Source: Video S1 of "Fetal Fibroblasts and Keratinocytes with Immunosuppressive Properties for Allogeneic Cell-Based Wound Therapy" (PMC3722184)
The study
The authors grow and bank fibroblasts and keratinocytes from the back skin of a single human fetus (about 19 weeks of gestation), characterise them, and test their behaviour alone and together in immune-cell, cytokine-release and in vitro scratch assays.

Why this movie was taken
It is the keratinocyte-only condition of the scratch assay; companion movies show fibroblasts alone and a 1:1 mix of both. Keratinocytes were seeded at 100,000 cells per well in 12-well plates and left overnight to form a confluent monolayer, which was scratched with a pipette tip. The medium was then replaced with fresh non-supplemented medium. Single panel, greyscale transmitted-light time-lapse, no fluorescent marker; the cell-free vertical band in the first frame is the scratch. One image every 10 min at 5% CO2; the printed clock (h:min) runs from 00:00 to 22:10, although the methods state 20 h. No scale bar is given.

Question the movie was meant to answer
What do the keratinocytes at and behind the scratch edges do over time, and how does the cell-free area change, if at all?

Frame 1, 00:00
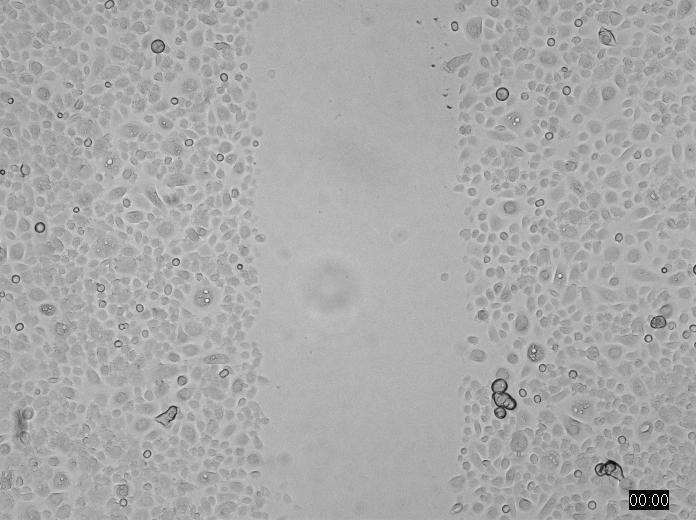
These human fetal skin keratinocytes normally build and renew the epidermis, held to their neighbours by desmosomes and E-cadherin junctions and to the matrix by integrins. In wounded epidermis, known work shows that keratinocytes at the margin loosen these contacts, extend Rac- and actin-driven lamellipodia and crawl over the exposed matrix, while cells behind them follow and later divide. The scratch removes neighbours and frees space, and the unsupplemented medium probably withholds added growth factors such as EGF, so the assay asks how far the keratinocytes move on their own, without fibroblasts to supply paracrine signals.

At this moment the keratinocytes have not visibly responded. Both margins are fairly straight, edged by small, compact cells without broad lamellipodia, and the gap holds almost no attached cells. The sheet behind is mixed: many small polygonal or oval cells, which may be the more proliferative basal-like ones, lie among larger, flatter, sometimes vacuolated cells that are probably differentiating or stressed. Thin spaces separate many cells, especially near the margin in the close-up, so the layer is less tightly sealed than a mature epithelium. Scattered round, refractile cells and clumps are probably loosely attached, dying or dislodged by the tip; some could be mitotic, which a single frame cannot settle.

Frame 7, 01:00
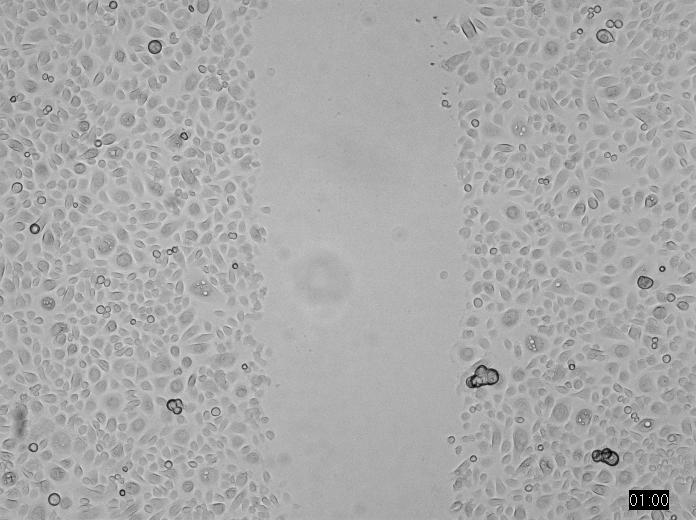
The keratinocytes are dividing and shuffling within the sheet, but they have not yet begun to close the wound. Several rounded cells behind the margins pinch into touching pairs. The clearest is a large sphere behind the right margin that elongates, becomes a doublet and then flattens as two daughters. This settles part of the earlier uncertainty: some refractile cells were mitotic. Divisions this soon after scratching probably come from cells already committed to mitosis, rather than from a response to the wound.

Behind both edges, cells change shape and neighbours, and many look more elongated, with clearer spaces between them. This suggests motile cells with loose, remodelling contacts, although focus may sharpen the outlines. Margin cells shift only slightly and the gap keeps nearly its full width, so motility is not yet turned into net advance. Polarised protrusion and traction may still be developing. The bulky clump compacts and shifts toward the gap, probably carried or drifting as loosely attached cells rather than leading migration.

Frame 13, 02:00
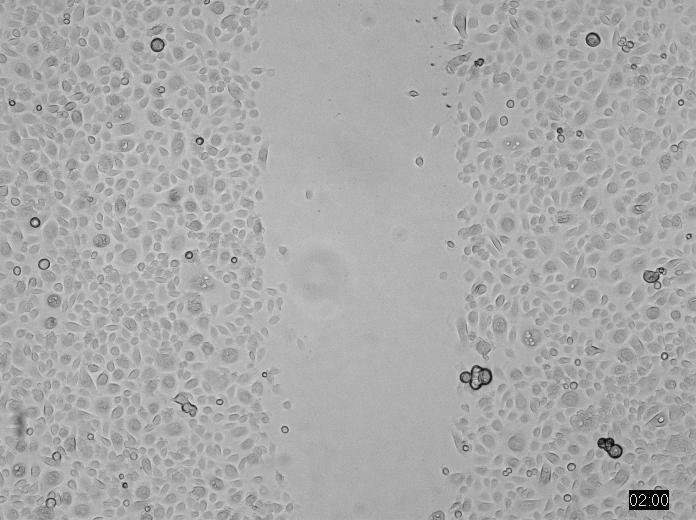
Keratinocytes are starting to enter the gap, first as scattered individuals rather than as a joined front. One small cell leaves the left margin and advances steadily, covering roughly a fifth of the gap's width in the hour. Another moves out from the right margin over the last 20-30 min, and a few more lie just ahead of both edges. Such sustained, outward movement fits crawling better than drift, probably driven by Rac-dependent protrusion and integrin traction, with cell-cell contacts weak enough to break. Protrusions are too thin to resolve here.

The margins themselves advance only slightly, most clearly on the lower left. Some edge cells stretch along the wound border rather than into it, so polarity is not yet uniform. A small round cell behind the right margin becomes a doublet, probably another division.

The small clump behind the left margin flattens and extends processes, so at least some of its cells are viable and adhesive, whereas the two bulky clumps on the right stay rounded.

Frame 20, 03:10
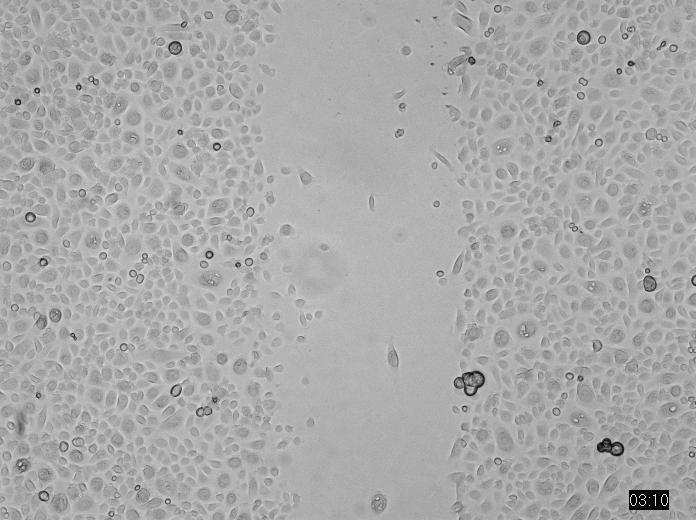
The keratinocytes are now invading faster as individuals, while the sheets behind them hardly advance. The lone cell from the left margin keeps crawling steadily and is now near mid-gap. A spindle-shaped cell leaves the right margin just above the bulky clump, stretches with a thin tail back toward the edge, then breaks free and crosses about a third of the gap within an hour. That tail suggests strong forward traction, with rear adhesions released late, probably by myosin contraction and integrin turnover. A larger granular cell crawls in more slowly from the lower right.

A cell that lay stretched along the left border has turned into the gap, so edge cells can repolarise. Lower left, small cells spread out ahead of the margin as a loose fringe, which fits weak cohesion. One rounded cell in the gap becomes a pair, probably a division.

The small clump behind the left margin comes apart. One cell separates as an elongated body by about 02:20 and draws up into a sharply outlined oval by 03:10, while the rest tightens into a doublet. At least one cell was therefore able to spread, but its attachment did not last.

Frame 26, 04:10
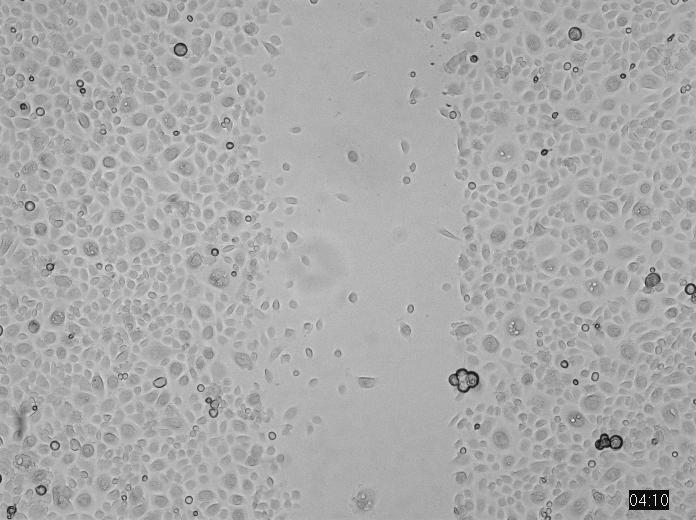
Keratinocytes keep colonising the gap as loosely scattered single cells, and more of them are now detaching, while both margins barely advance. The left side contributes most: small cells form a looser, deeper fringe, and one larger cell advances about a quarter of the gap's width, faster in the second half hour. From the right margin, one cell pulls away, briefly rounds up, then elongates again farther in. Higher up, another edge cell now points a tapered body into the gap, so repolarisation continues there.

Direction is not fixed. The spindle cell that broke free earlier shortens, turns from lying along the wound to lying across it, and creeps more slowly toward the left margin. This probably reflects a protrusion collapsing and a new Rac-rich front forming, unconstrained by neighbours. The large granular cell below it also lags, perhaps because it is more differentiated or stressed.

Lone cells spreading this way occupy space without restoring a barrier. The bulky clumps remain rounded and show no sign of spreading.

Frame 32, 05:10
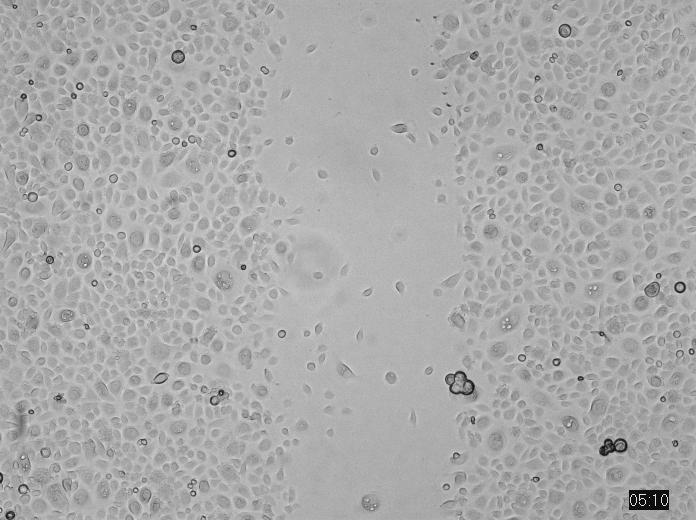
Keratinocytes in the gap now move as independent crawlers that pass one another without joining, so scattering still outpaces sheet closure. A cell that began near mid-gap in the upper wound crosses about a quarter of its width toward the right margin, stretching as it goes, while two smaller cells travel the other way past it. Farther down, another two swap sides at close range and keep going. These encounters produce neither a lasting attachment nor an obvious halt, probably because cadherin contacts form too weakly or briefly to hold them.

Direction also varies: the former spindle cell still creeps toward the left margin, and a neighbour shifts mainly along the wound. The large granular cell near the bottom looks more compact and hardly moves.

More small cells now lie ahead of the upper right edge, but both margins stay nearly fixed. Within the right sheet, a small rounded body collapses into a dark, threadlike remnant, probably a dying cell. The bulky clumps remain rounded.

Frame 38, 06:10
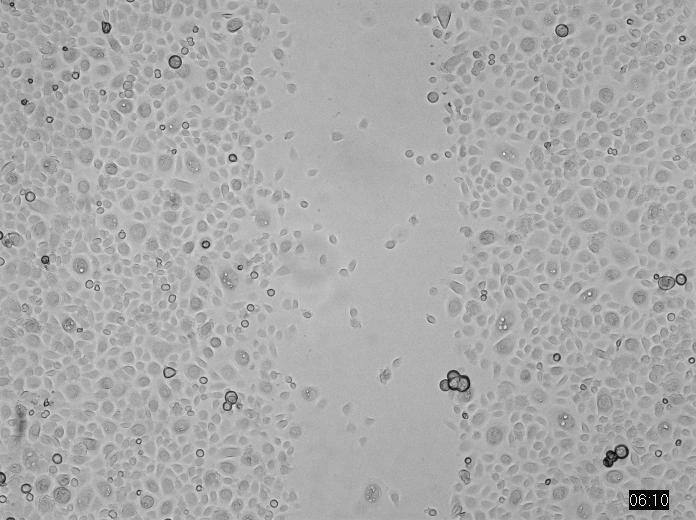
Keratinocytes keep scattering into the gap, but individual cells switch between crawling and rounding, so little of their movement becomes lasting closure. The upper cell that was crossing toward the right margin keeps going, thins into a spindle, then is round near that edge by the end. It has either entered mitosis or released its adhesions, and one frame cannot tell which. Several small cells just below it also round up.

Farther down, a right-margin cell stretches into a long spindle pointing into the gap, then shortens. A compact cell later lies ahead of it, probably the same cell after its rear let go. The former spindle cell crosses about a fifth of the gap toward the left margin and becomes oval. Two pairs now touch mid-gap, though whether these contacts hold is unknown.

Two round cells in the right sheet become doublets, so proliferation continues without supplements. Both margins barely advance, and the bulky clumps stay rounded.

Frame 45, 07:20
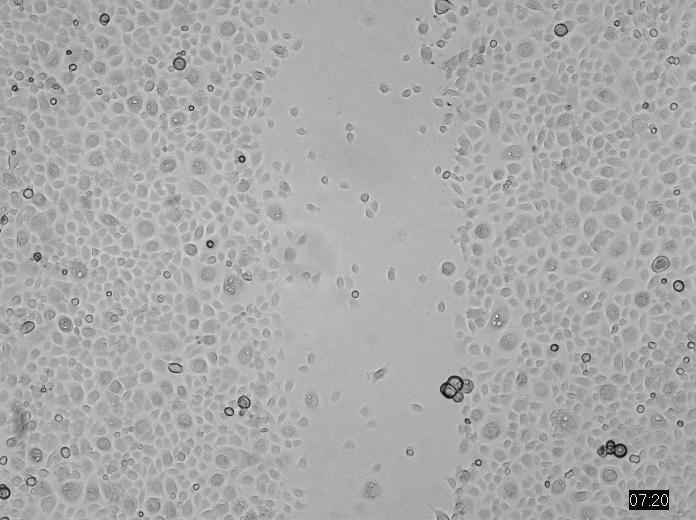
The keratinocytes already in the gap are now adding to their number by dividing there, as well as by arrivals from the edges. In the upper gap a lone crawler stops and rounds up within about 20-30 min, pinches into a touching pair by about 07:00, then re-spreads as two daughters. Mitosis disassembles most adhesions, so migration pauses, and it evidently needs neither neighbours nor added supplements.

Cell contacts remain brief. The two spread-apart cells mid-gap converge and touch for most of the hour, while the pair below separates, one partner turning round. This supports the idea that cadherin junctions form but do not mature. From the right margin, above the bulky clump, a larger cell moves out, then alternates between rounding and flattening, perhaps failing to stabilise integrin adhesions. Several small round cells off the upper right edge spread again and travel mainly along the wound, so their rounding was reversible.

Doublets still form in the right sheet, both margins barely advance, and the clumps stay rounded.

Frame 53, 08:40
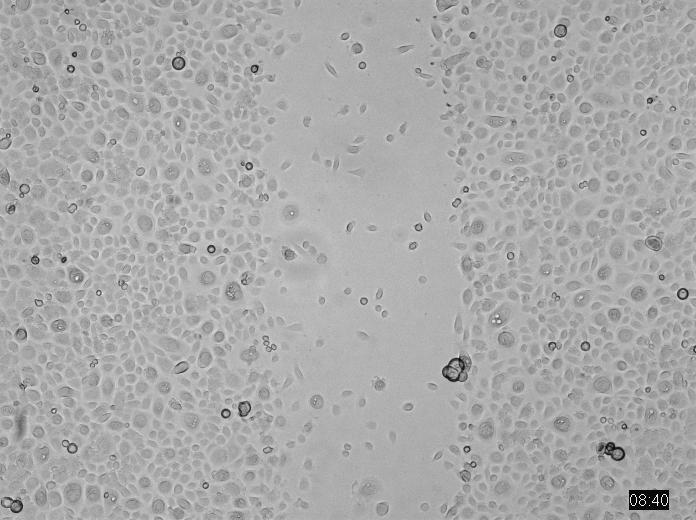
The keratinocytes are still dispersing rather than closing ranks, and the upper gap now holds a noticeably denser scatter of single cells, fed from both margins. Cells also multiply where they stand: just below mid-gap a cell that has been round for at least half an hour is a pair at 08:20, and its daughters flatten and part within about twenty minutes, while another divides in the lower gap at 08:40. Each division there turns one loose crawler into two, with no sign that the daughters hold together.

One cell off the upper left edge crawls steadily on a diagonal, more along the wound than across it, ending as a spindle. Cells off the upper right edge stretch out, then some shorten and round up farther in. Of the pair touching mid-gap, one appears to separate and crosses roughly a quarter of the gap toward the right margin, so that contact did not mature into a stable junction. The larger cell that left the right margin stretches along the border and ends up back against the sheet, so some departures are reversible. The granular cells lower in the gap barely move.

Rounded cells in the right sheet become doublets and flatten within about half an hour. Behind the left margin, two neighbouring round cells at 08:20 are four small bodies by 08:40, most simply two divisions side by side. Both margins hardly advance in this interval, and the clumps stay rounded.

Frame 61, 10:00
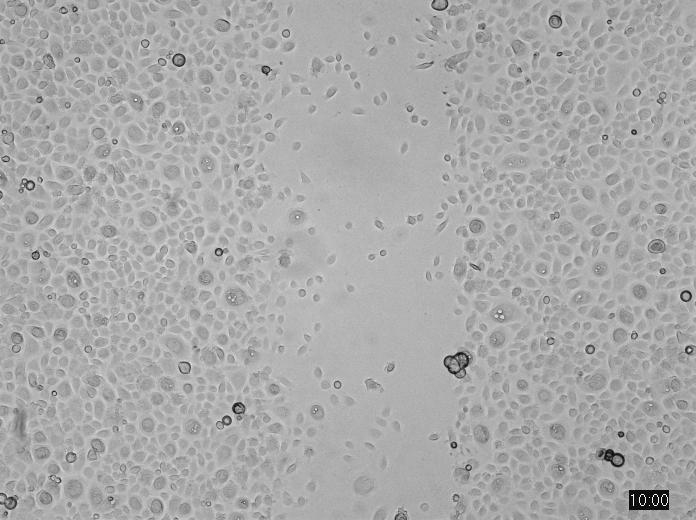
The keratinocytes in the gap are multiplying as well as moving, so the occupied area grows overall even though individual patches are won and lost. Four round cells in or at the edge of the gap pinch into pairs between 08:50 and 09:40, one near mid-gap, one at the left fringe, one toward the right margin and one in the upper gap. Most daughters flatten and move apart within ten to twenty minutes.

Small cells now gather in a loose group in the upper gap, near the left margin, with others scattered toward the right. The stretch just below, which held about a dozen cells at 08:40, is almost empty, and some mid-gap cells end close to the right border. This fits a persistent random walk: free space permits crawling, but without durable junctions or a strong guidance cue it probably does not hold cells at mid-gap. In the lower gap, by contrast, small cells are collecting in a loose, evenly spaced group beyond the left fringe. There one cell briefly stretches into a long spindle across the wound around 09:10, then shortens, fitting transient traction followed by rear release. The larger granular cells barely move.

In the right sheet, a round cell becomes a doublet and flattens within about half an hour. A thin, dark cell appears just behind that margin, perhaps dying or strongly stretched. Compared with 00:00, the left edge has crept in by about an eighth of the gap and the right by rather less, too slowly to stand out within one interval. The bulky clumps stay rounded.

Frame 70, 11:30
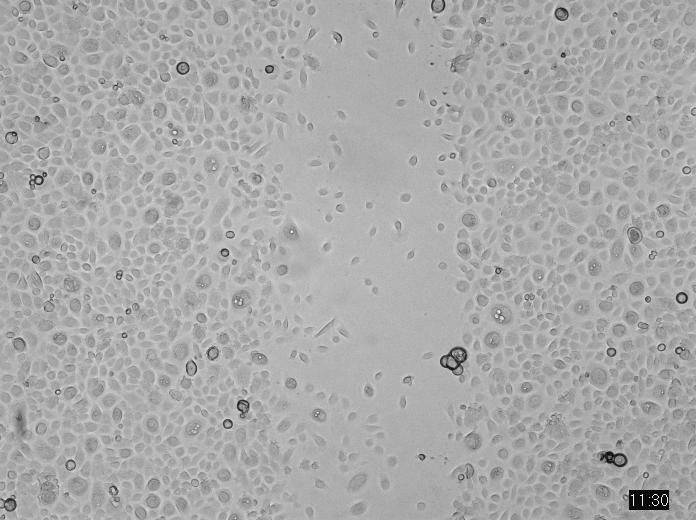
The keratinocytes have repopulated part of the gap they had vacated. About a dozen small cells now dot the nearly empty stretch below the upper group, while that group has loosened. This supports the earlier idea of a persistent random walk: free space is revisited, but without durable junctions probably no cell is held there. Division adds to the supply: round cells in the lower gap become pairs at 10:20 and, at two places, at 11:00, and the daughters soon flatten and separate.

Two cells show contrasting traction. Near the right margin, one stretches into a long spindle by about 11:00, then is no longer elongated by 11:20, consistent with rear release. Off the left margin, another has become thin and spindle-shaped by 11:00 and stays so at 11:30, angled across the gap with little net travel, probably because its rear adhesions persist.

In the right sheet, a round cell at 11:20 is a doublet by 11:30, probably another division. The thin, dark cell behind that margin no longer stands out by 10:20, so its fate is unresolved. The upper left edge thickens and moves in by nearly a tenth of the gap, as small cells pack in behind its fringe, whereas the right edge hardly changes. The bulky clumps stay rounded.

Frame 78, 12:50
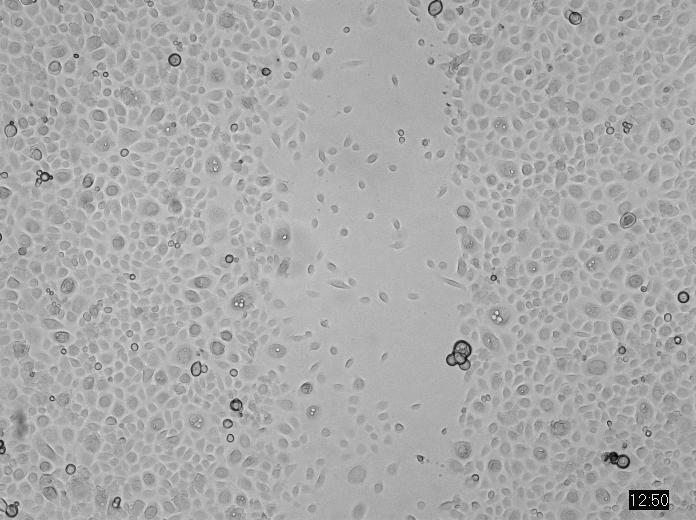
The keratinocytes are dividing inside the gap at least three times in this interval, and in the lower gap the extra cells are beginning to settle as a loose patch. Round cells become touching pairs in the lower gap at 12:00, near mid-gap at 12:20 and in the upper gap at 12:40, each after ten to fifty minutes spent round and almost in place. In the right sheet, round cells become doublets just below the bulky clump by 12:10 and elsewhere by 12:20. Without added supplements, the cells can probably still draw on stored growth signals or on factors they make themselves.

Elsewhere movement remains individual. Just above that clump, a right-margin cell stretches into a spindle angled into the gap from about 12:10 and is still extended at 12:50, suggesting front traction with slow rear release. The left-margin spindle I read as held by its rear appears to have shifted along the wound while staying elongated, so its adhesions do turn over.

The upper and middle gap stay a loose scatter. The lower third now holds roughly 35 small cells, spaced fairly evenly beyond the left fringe, so crowding may be starting to restrain them there. Neither edge moves further as a sheet, and the clump stays rounded.

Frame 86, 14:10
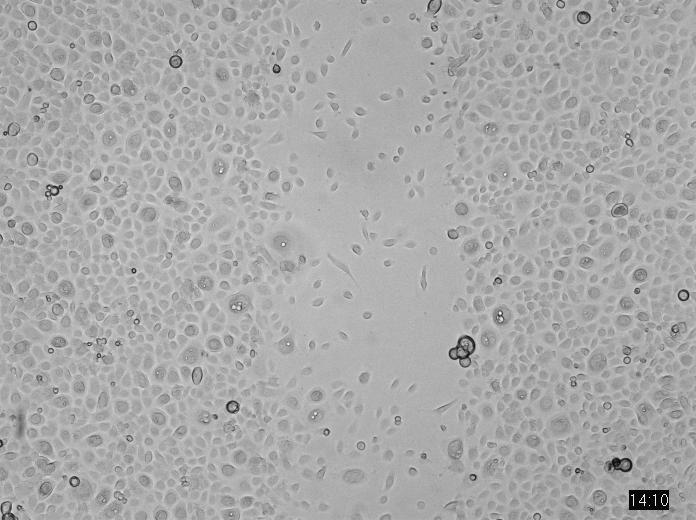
The keratinocytes show how a single crawler converts stretch into travel, but the gap is still being explored rather than closed. The right-margin spindle above the bulky clump lengthens until about 13:30, when it lies across the wound. It then moves off the border, and by 14:00 it has shortened and turned along the gap. Its rear adhesions have probably let go, and a new front has formed in another direction. The left-margin spindle instead grows longer and tilts with little net travel, suggesting its two ends still pull against each other. Lower on the right border, another cell stretches into the gap by 14:00.

Just above the first spindle's exit point, a larger edge cell extends outward around 13:30, then rounds by 14:10, either entering mitosis or losing its hold.

In the right sheet, one round cell is a doublet by 14:00 and another by 14:10, so division continues. In the lower gap, a cell that rounds up at 13:50 is a touching pair at 14:10, so the loose patch there also grows by division. Both margins hardly advance in this interval, and the clump stays rounded.

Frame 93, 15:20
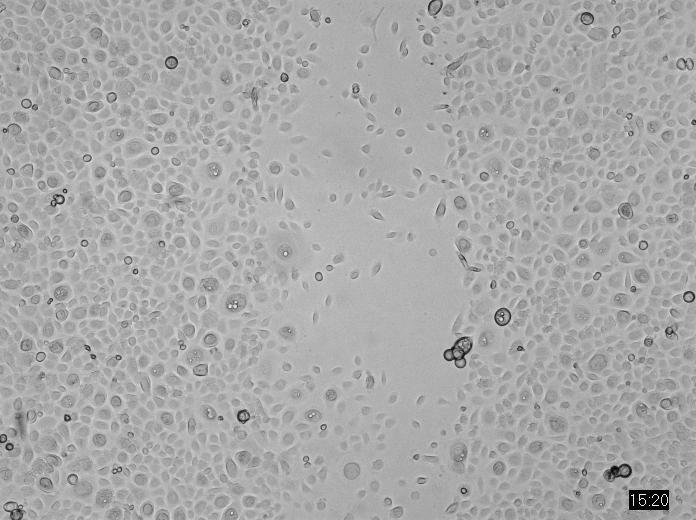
The keratinocytes keep switching between stretching, releasing and rounding, and the upper and middle gap remain a shifting scatter. The left-margin spindle shows no long form from 14:20 onward, so one end has probably let go at last. The lower right spindle swings to lie along the border by 14:40 and then shortens, without invading. The larger edge cell that had rounded at 14:10 soon elongates, rounds again, and probably becomes the spindle beside the border at 15:20. No doublet is seen, which favours unstable adhesion over mitosis.

A large, flat, vacuolated cell behind the right margin becomes a sharply outlined sphere between 14:40 and 15:00. It has let go of most of its matrix, either to enter mitosis or through stress; its outline stays smooth and its vacuoles intact, so nothing yet marks it as dying. Farther up the right sheet, a cell round by 14:40 is a doublet by 15:20, so proliferation persists.

Gap cells gather in a loose transverse band above mid-gap while the stretch below stays sparse. The lower third differs: about 40 small cells now lie there in a loose patch continuous with the left fringe. The left edge has moved in by about a sixth of the gap since 00:00, the right by about half as much.

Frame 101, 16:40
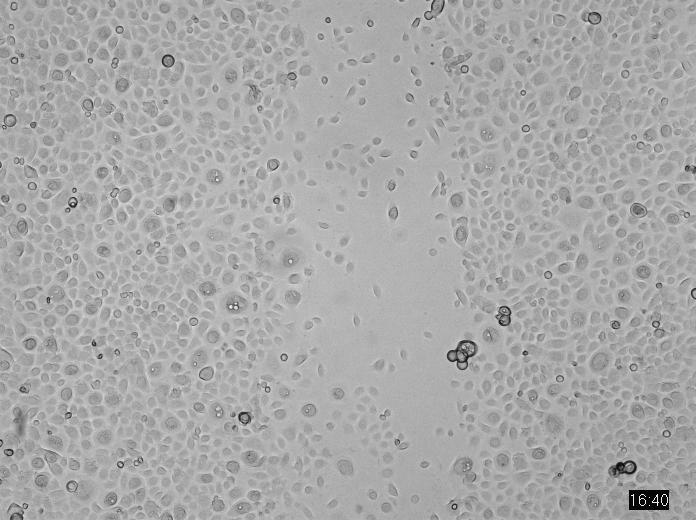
The keratinocytes keep dividing in the sheet and in the gap while single cells continue to scatter. The large sphere behind the right margin stays round for over an hour and a half, then within about ten minutes becomes two smooth bodies with a small lobe at their side. This timing fits prolonged mitotic rounding followed by cytokinesis; re-spreading would settle it, while an abnormal division or fragmentation could explain the extra lobe. Farther up the right sheet, a round cell becomes a doublet by 15:50. In the gap, round cells become pairs left of mid-gap at 15:30, at the left fringe at 16:20 and within the lower patch at 16:40.

A spindle-shaped cell beside the right border above mid-gap advances about a quarter of the gap's width, mostly after 16:00, and shortens into an oval. It has probably released its rear adhesions. The spindle just below it loses its long form by about 16:10 without clearly entering the gap.

The transverse band has loosened and the stretch below it remains sparse, so occupancy is still transient there. The lower patch persists, its small cells close to one another with only narrow spaces between them. The margins move little in this interval, and the bulky clump stays rounded.

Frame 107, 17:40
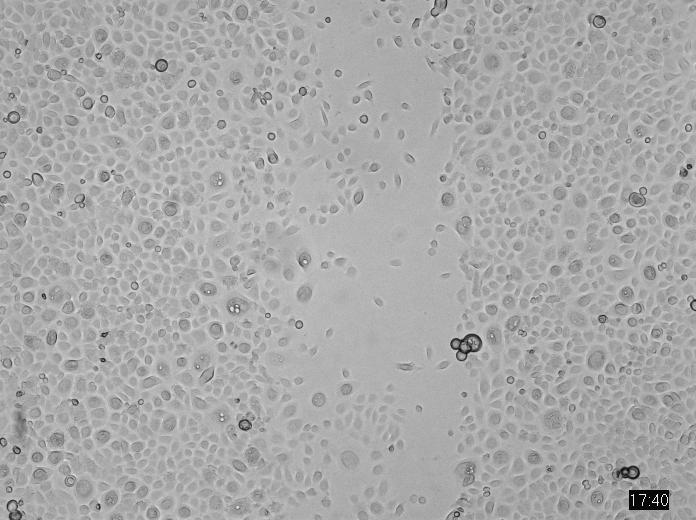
The keratinocytes behind the right margin complete a division of a large, vacuolated cell. Its two bodies loosen by 16:50, separate into two clear cells by 17:00 and then flatten; by 17:40 both lie spread in the sheet, the lower one larger, and each carries bright vacuoles. The small extra lobe is gone by 17:00, so it was probably a bleb. Some large, vacuolated cells therefore still cycle. Several smaller round cells in this sheet also become doublets within 10-20 minutes and soon flatten, presumably as integrin adhesions reform, and one at the left fringe divides at 17:30.

In the lower gap the small cells now behave less like free crawlers. From 17:00 to 17:40 most keep their neighbours and shift little, moving at close to the slow pace of the sheet, while cells in the upper gap still travel several times farther in an hour. Crowding, or contacts that last longer here, probably restrains them.

Just off the left margin, a cell with a bright inclusion moves slightly inward and looks compact and sharply outlined by 17:40. It leaves an out-of-focus shadow as it goes, so it is probably starting to crawl rather than truly contracting. One larger oval cell crawls steadily about a sixth of the gap's width toward the left margin, while a spindle at the right border stretches by 17:20 and soon shortens without invading. The left edge has now moved in by about a fifth of the gap since 00:00; the right stays nearly fixed.

